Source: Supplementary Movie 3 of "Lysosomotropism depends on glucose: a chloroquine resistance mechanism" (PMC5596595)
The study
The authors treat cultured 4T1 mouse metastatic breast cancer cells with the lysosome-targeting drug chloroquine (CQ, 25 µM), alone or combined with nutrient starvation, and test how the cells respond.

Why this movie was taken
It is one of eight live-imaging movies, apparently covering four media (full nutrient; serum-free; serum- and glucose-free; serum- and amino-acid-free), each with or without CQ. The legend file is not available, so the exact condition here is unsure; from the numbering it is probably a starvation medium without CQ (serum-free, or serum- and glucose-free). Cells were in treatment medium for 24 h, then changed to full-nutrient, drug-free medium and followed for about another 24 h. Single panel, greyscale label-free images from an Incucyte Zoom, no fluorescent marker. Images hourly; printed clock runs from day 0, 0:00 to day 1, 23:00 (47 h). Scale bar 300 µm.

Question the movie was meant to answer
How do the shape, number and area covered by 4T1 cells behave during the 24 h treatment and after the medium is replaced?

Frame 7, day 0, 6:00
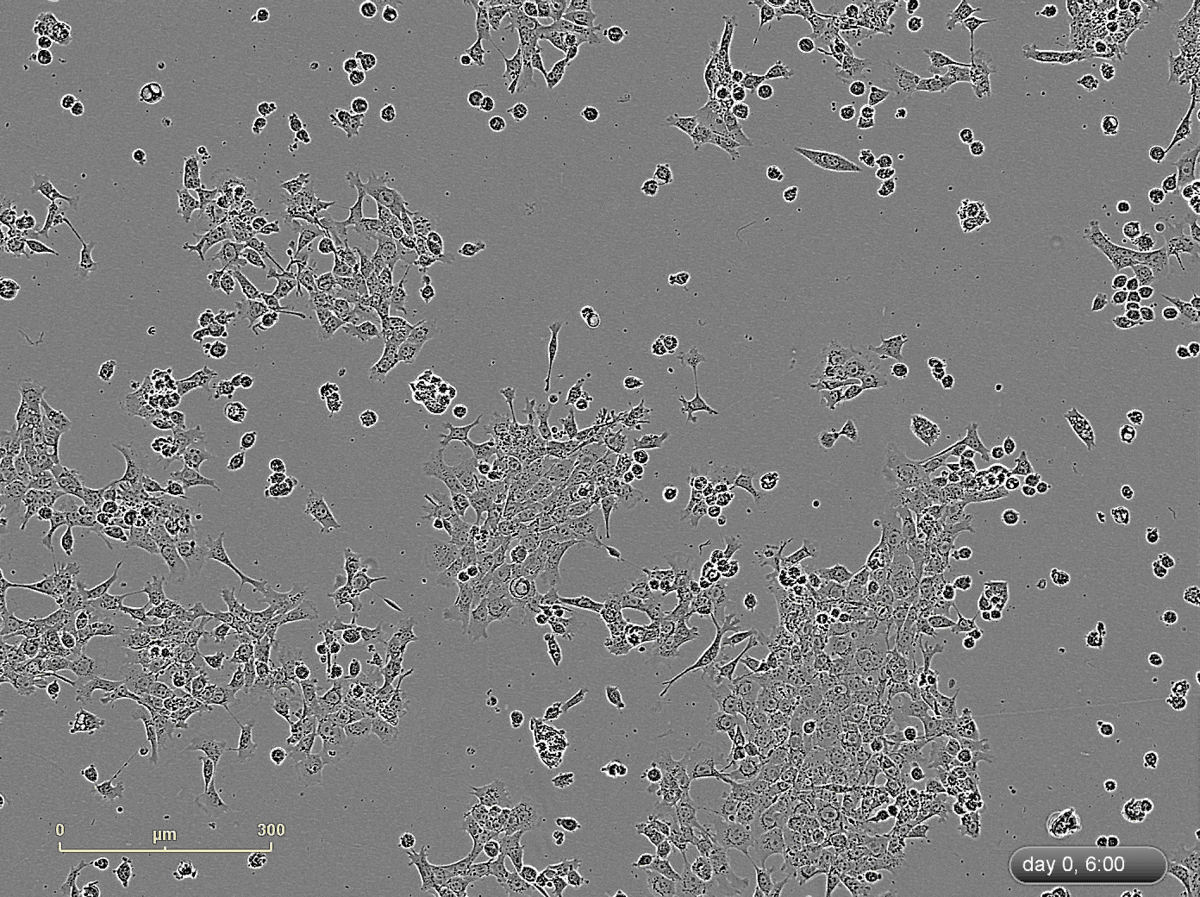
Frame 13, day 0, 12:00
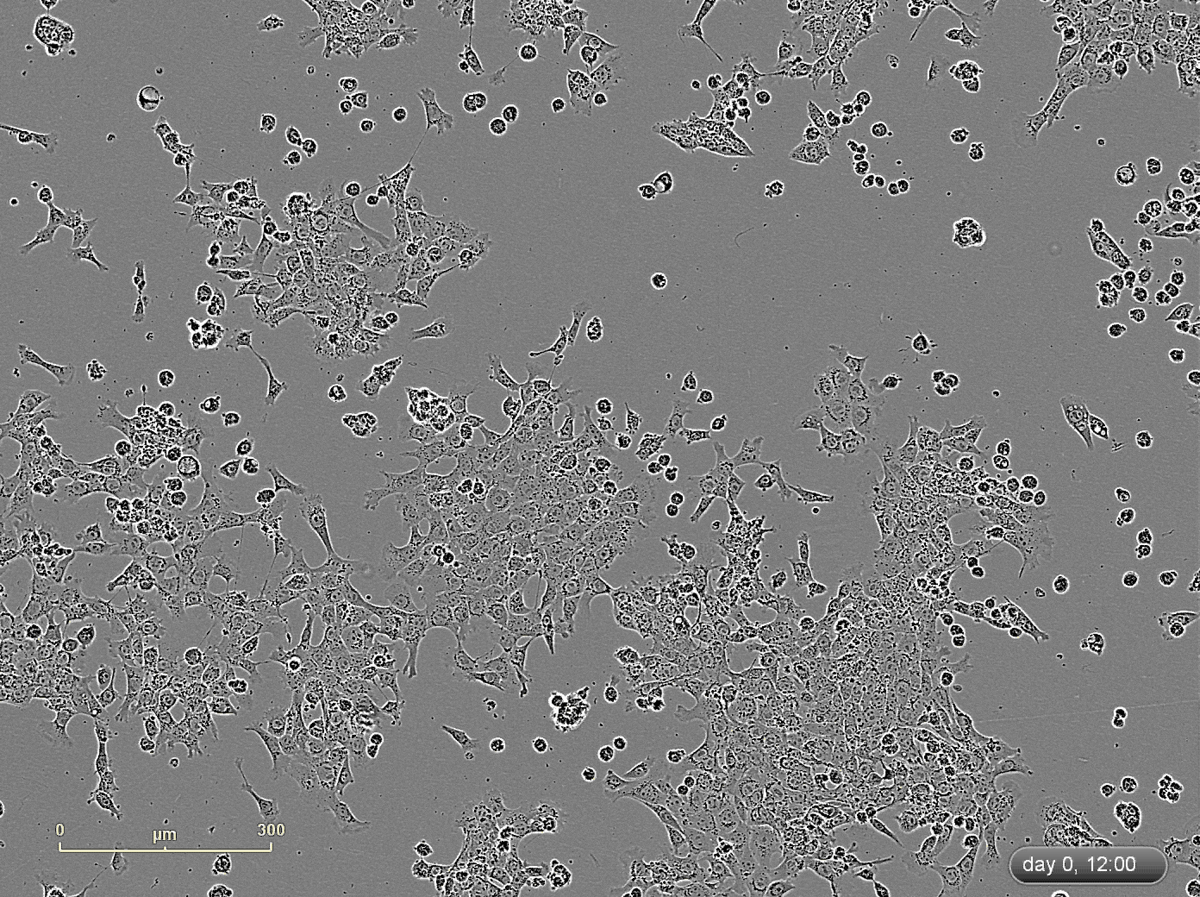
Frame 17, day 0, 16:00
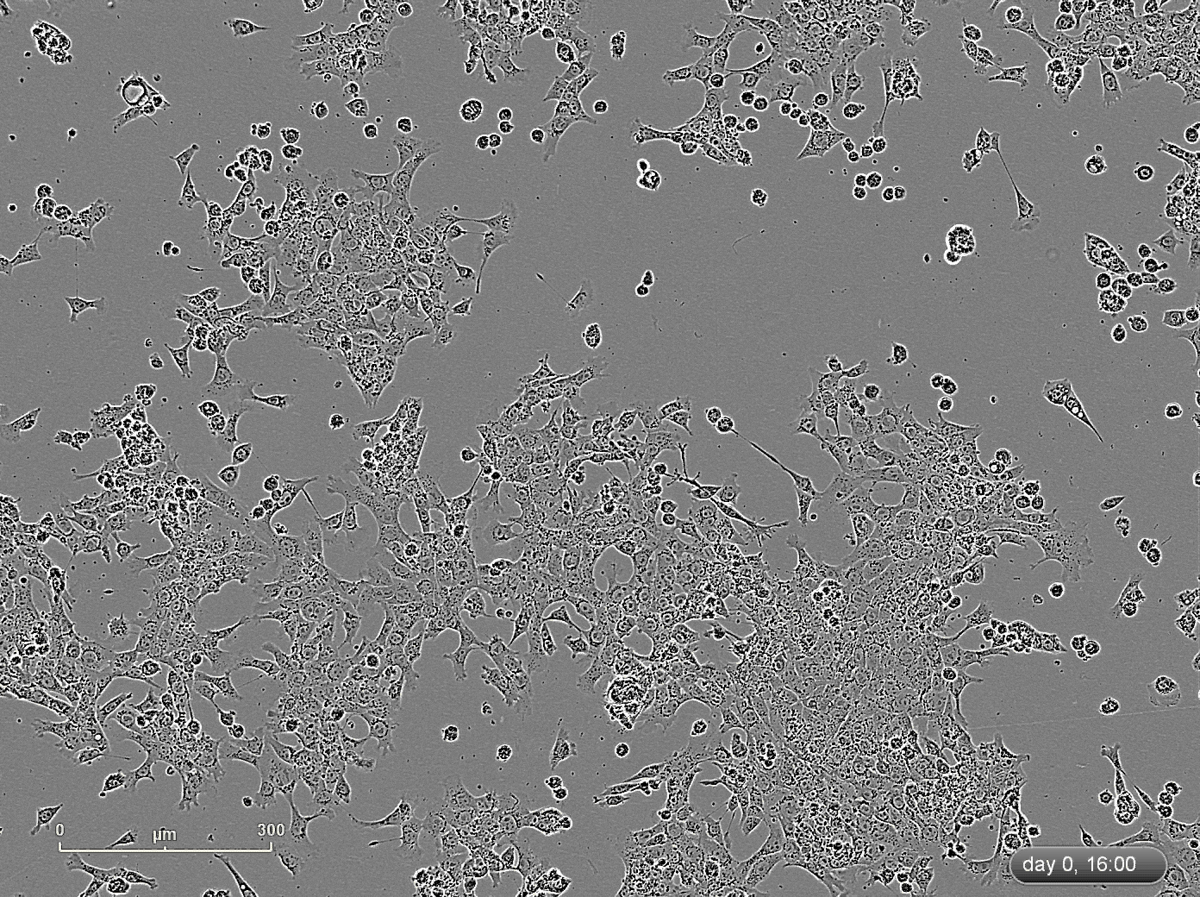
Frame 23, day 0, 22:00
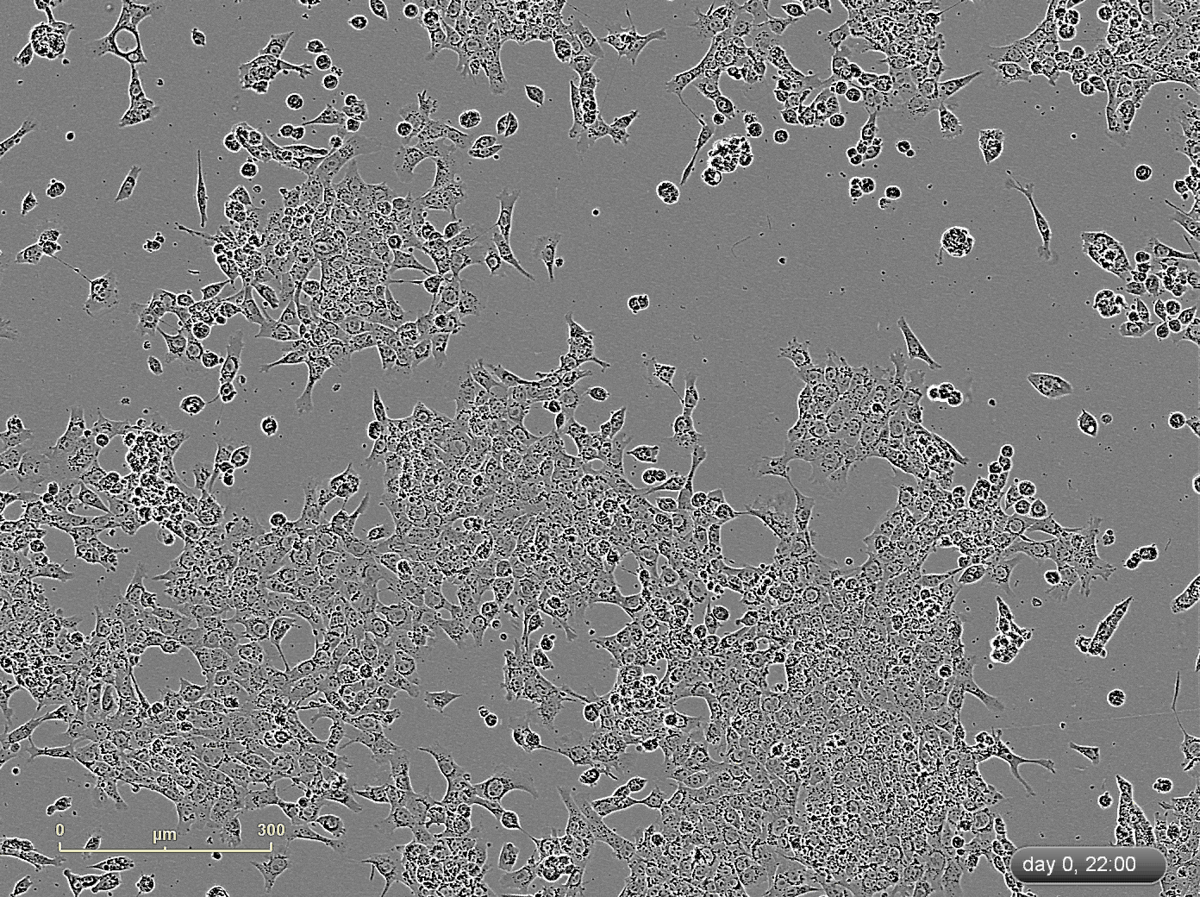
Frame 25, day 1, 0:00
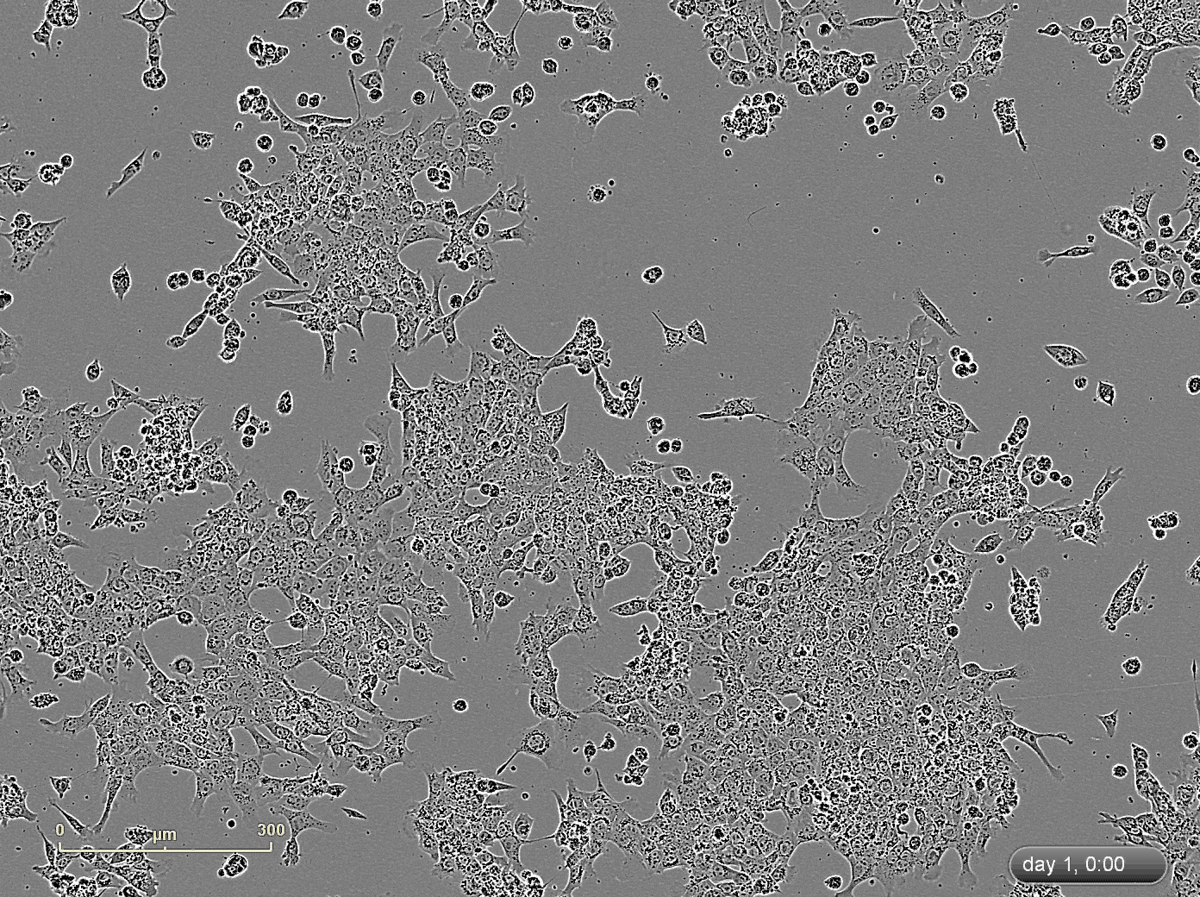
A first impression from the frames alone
Dark perinuclear granules build up while the cells keep migrating, joining and spreading. Seen: flat cells gain coarse dark granules around the nucleus during the treatment phase (notes: about 10 to 15% of flat cytoplasm) while cover rises from about 29 to 57% and no death wave appears. Known: chloroquine is trapped in acid compartments and swells lysosomes in other cells. Inference: a lysosomal load tolerated without loss of motility, which would point to drug in nutrient-containing medium rather than the starvation suggested by the movie's numbering. Lipid droplets, autophagic vesicles or crowding could look alike.

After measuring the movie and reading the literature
Chloroquine fills fed cancer cells with dark granules
In one filmed well, mouse breast cancer cells given chloroquine in full medium gain coarse dark granules over a day while they go on covering the dish, more slowly than an untreated well, which fits the drug-swollen lysosomes the source paper already reports.

What could not be shown comes first. Whether the cells kept their motility is untested: hourly images defeated tile tracking. Whether granules ring the nucleus rests on eye; my automatic test showed no enrichment, but its detector missed the nuclei. No marker was imaged here, and the movie of CQ without glucose, the best negative control, could not be opened.

What is seen is plain. Flat 4T1 cells gain coarse dark granules during the first day while their islands grow and merge. At equal local cover (0.75-0.92) strong dark spots rise from 8.9 to 23.4 per 10^4 µm² by frames 21-24, against 6.4 to 9.6 in the untreated movie; the other two cover classes agree. This is one CQ well against one untreated well. A second CQ well, without serum, also gains granules before its cells die. The zooms show a 3.3-fold rise against 1.4-fold, but start 3-fold apart. Total dark area hardly changes, so the reader's 10 to 15% did not hold.

The first reader's guess about the medium is right. The legend places this file as CQ alone, movie 4 registers inside it, and Figure 4d Ctrl +CQ shows the same cells. My cover values match Figure 4e.

The likeliest granules are swollen lysosomes. In these cells at this dose the paper shows LAMP-1 compartments enlarging around the nucleus. That identity is inferred. LC3 and p62 structures crowd the same region at 24 h, and in another cell type the dark bodies under CQ held neutral lipid, so a mixture is likely.

'Tolerated' needs limits. No wave of rounding occurs and the paper calls CQ alone non-toxic. Yet cover rose by 0.29 in 23 h against 0.45 untreated, clonogenic index reads near 80% in one figure, and Galectin3 marks lysosomal damage at 18 h in CQ alone.

The paper reports the swelling, the survival and the growth curve, and prints this field with granules visible, without describing or counting them live. What remains is that the load is still high a few hours after the medium change (23.5 against 10.4, frames 27-30). Later, crowded untreated cells score equally or higher, so recovery is unresolved. The finding is real but ordinary.

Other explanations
1. Autophagic vesicles (0.2 as the main component, 0.6 as a contributor). For: bright LC3 and p62 structures around the nucleus after 24 h CQ in full medium, LC3-II 4.5-fold. Against as sole cause: enlarged LAMP-1 compartments, and autophagy-deficient MEF swell too. No marker in the movie separates them.
2. Neutral lipid droplets (0.1 main, 0.3 contributor). For: in CQ-treated ARPE-19 the dark dense bodies stain for neutral lipid while vacuoles are LAMP-2 positive. Against: NIH 3T3 in the same paper had none. Untested in 4T1 here.
3. Crowding or well-to-well difference (0.05). For: crowded untreated sheets score as high or higher late (60.5 against 55.3 weak spots, frames 46-48); one well each. Against: 2 to 2.4-fold excess at equal cover at frames 21-24, similar full-field start.
4. Starvation without drug (below 0.02). Against: legend, registration, figure panel, growth curve.
5. Focus or display change (below 0.03). Against: constant background and unchanged bare substrate.

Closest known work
Nearest: PMC5596595 (source; opened). Same cells, drug, dose; lysosome swelling in fixed cells and tolerated CQ in full medium. Left over: only an hourly count of granules in the live label-free movie.
PMC3125200 (opened at passages): CQ-treated ARPE-19 and NIH 3T3 in phase contrast; LAMP-positive vacuoles, plus neutral-lipid dark bodies in ARPE-19, at doses sparing viability for 24 h. Same phenomenon, other cells; no hourly movie in the passages read.
PMC10411645 (opened at passages): low-dose CQ expands lysosomes and impairs their reformation in retinal pigment cells. Other cells and dose; no label-free movie of spreading in the passages read.

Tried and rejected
Perinuclear test: detector marked mostly non-nuclei, and its ratios show no enrichment. Tile tracking for motility: 1-5% matched in the growing wells, up to 25% in the dying serum-free CQ well. Total dark area: insensitive. Spot counts after about frame 33: not specific. Zoom levels: baselines differ 3-fold, only the rise is used. First texture script gave no output. Searches found no closer case.

